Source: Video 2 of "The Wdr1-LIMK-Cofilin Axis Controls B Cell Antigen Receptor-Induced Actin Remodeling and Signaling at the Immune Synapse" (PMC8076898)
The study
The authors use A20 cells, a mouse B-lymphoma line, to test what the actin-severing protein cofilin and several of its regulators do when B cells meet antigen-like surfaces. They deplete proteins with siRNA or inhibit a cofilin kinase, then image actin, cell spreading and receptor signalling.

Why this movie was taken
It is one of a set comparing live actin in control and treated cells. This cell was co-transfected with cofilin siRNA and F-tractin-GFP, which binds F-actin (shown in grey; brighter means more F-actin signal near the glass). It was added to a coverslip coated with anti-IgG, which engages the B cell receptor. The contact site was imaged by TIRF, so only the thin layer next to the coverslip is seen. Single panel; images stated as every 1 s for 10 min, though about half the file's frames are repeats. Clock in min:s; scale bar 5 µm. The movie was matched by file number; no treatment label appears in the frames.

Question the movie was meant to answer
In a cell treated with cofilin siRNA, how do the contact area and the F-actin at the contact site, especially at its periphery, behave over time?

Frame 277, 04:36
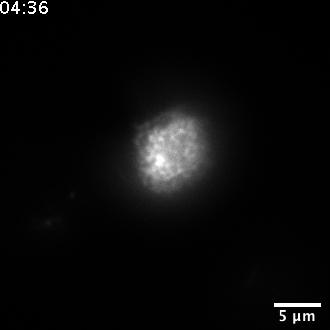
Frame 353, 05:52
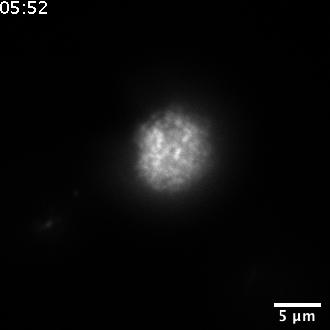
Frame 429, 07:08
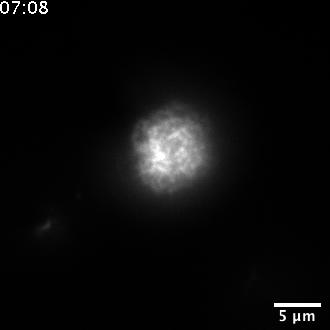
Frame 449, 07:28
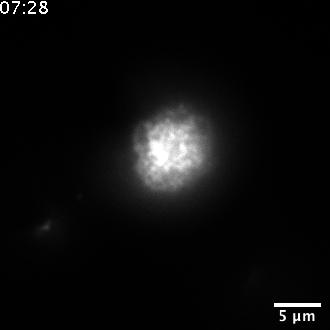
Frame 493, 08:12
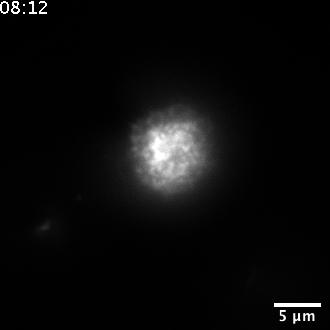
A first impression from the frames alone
Two off-cell F-tractin spots appear mid-movie, roughly aligned with a later flank projection. Seen: the spots become clear at about 03:24-03:42. The elongated one brightens to about 06:00-07:30, then dims by 10:00. They lie roughly in line with the contact, and the thin projection that leaves the flank by 08:52 points broadly toward them. Inference: a tether, nanotube or retraction fibre held above the TIRF layer could touch the glass only at these points, so the cell may be more extended than its footprint suggests. Migratory debris, a shed fragment or the foot of a neighbouring cell are simpler alternatives. The notes do not describe these objects.

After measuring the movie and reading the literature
Off-cell spots probably mark a dim neighbouring cell
Two faint actin spots that seem to sit on bare glass near a B cell appear inside the weak glow of what is probably a second, much dimmer cell, so the larger spot is most simply that cell's own touch point, while the owner of the smaller spot cannot be settled.

The two spots are real, but the glass around them is probably not cell-free. This rests on one field, and the decisive image (brightfield, membrane dye or a z-stack) does not exist.

The elongated spot lies 11-12 µm outside the contact, emerges near frame 189, peaks near frame 395 and then loses more than half its brightness. The punctum lies about 9 µm out, later about 7 µm, emerges near frame 203, flickers, and is brightest at the end. Weak precursors exist from frames 121-181.

Contrast stretching shows what the first reader could not see: a round glow 6-7 µm across, present in frames 1-49, before either spot. It is brighter than 27 of 31 control positions at the same distance; the other four fall on a second diffuse body. It is also very dim. It is lost at a stricter threshold, later merges with the main cell's halo, and in single frames beats the dark valley beside it in only 28 of 50. Still, its far side keeps its level while the elongated spot rises and falls, the glow is far broader than that around the point-like punctum, and it barely changes while the main cell doubles in signal. I infer a dim neighbour, mostly above the TIRF layer, with the elongated spot as its small contact.

The punctum is less certain. It starts inside the glow but creeps about 2 µm toward the main cell and leaves the early outline. A neighbour's protrusion is only somewhat favoured over a process of the main cell or debris.

For the tether itself there is little. No line joins the stub, punctum and distal spot, although dim or raised lines would be missed. The alignment improves only because the two spots move apart, their brightness is not positively coupled, and the stub appears about 5.7 min later with an unstable axis.

Isolated spots recur in 0 of 4 other movies. Peaks I first counted in Videos 1 and 4 belong mostly to visible neighbouring cells; Video 4 also has faint web-like material between cells. Neighbours or their glow occur in 3 of 4, and the paper's fixed images show close and out-of-focus neighbours.

Figure 4A shows both spots faintly and unmarked; the text read does not discuss them. Puncta under settling lymphocytes and A20 nanotubes are known. The finding is ordinary, and nothing ties it to cofilin.

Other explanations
1. Process, tether or retraction fibre of the main cell. About 0.05 for E, 0.22 for P. For: P creeps toward the main cell and leaves the early disc; a raised process is invisible in TIRF; Video 4 has faint web-like material between two cells. Against: no line brighter than about 2 levels; P and E diverge; both spots precede the stub by about 5.7 min; E has its own broad glow.
2. Shed fragment or debris. About 0.06 for E, 0.21 for P. For: small, P isolated and flickering. Against for E: prior cell-sized glow, slow rise and fall, changing shape.
3. Optical ghost, drift or compression artefact. About 0.02. Against: E and P move independently, and both are visible in the authors' own final-frame panel. Compression does limit the evidence for the disc.
4. Nanotube joining the two cells, with P on it: below 0.05 and included in rival 1 for P; not excluded.

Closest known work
Nearest: PMC10036606 (opened, passages). T cells settling on a bilayer first show small TIRF membrane puncta that come and go (about 8 s). Same: small TIRF spots beneath a cell body not yet settled. Differs: T cell line, membrane dye, bilayer, far shorter life than the minutes here.
PMC8076898 (source, opened): same movie; spots faintly visible, not discussed.
PMC11011538 (opened, passages): A20 cells form F-actin nanotubes hovering above the substrate, so a tether is biologically possible; no TIRF touchdown spots or cofilin knockdown in the passages read.
PMC8318000 (opened, passages): F-tractin TIRF of Raji D1.3 cells; no off-cell spots in the passages read.
Left as new: nothing established; only P's slow creep toward the main cell, one object, unexplained.

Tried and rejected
Connecting line: not found, with limited sensitivity. Common drift: rejected, P and E move apart. Positive coupling of P with E or the main cell: none after detrending (-0.27, -0.20). Disc as scattered main-cell light: disfavoured by its early time course and by 27 of 31 control positions. Glow as simple blur of E: disfavoured by the steady far-left part and the point-like P profile. Stub pointing at the spots: axis too unstable. My first reading that Videos 1 and 4 repeat the spots is withdrawn: those peaks are mostly within neighbouring cells' own footprints. Fixed-box maxima for E and P in a check caught box borders and were replaced by checks.

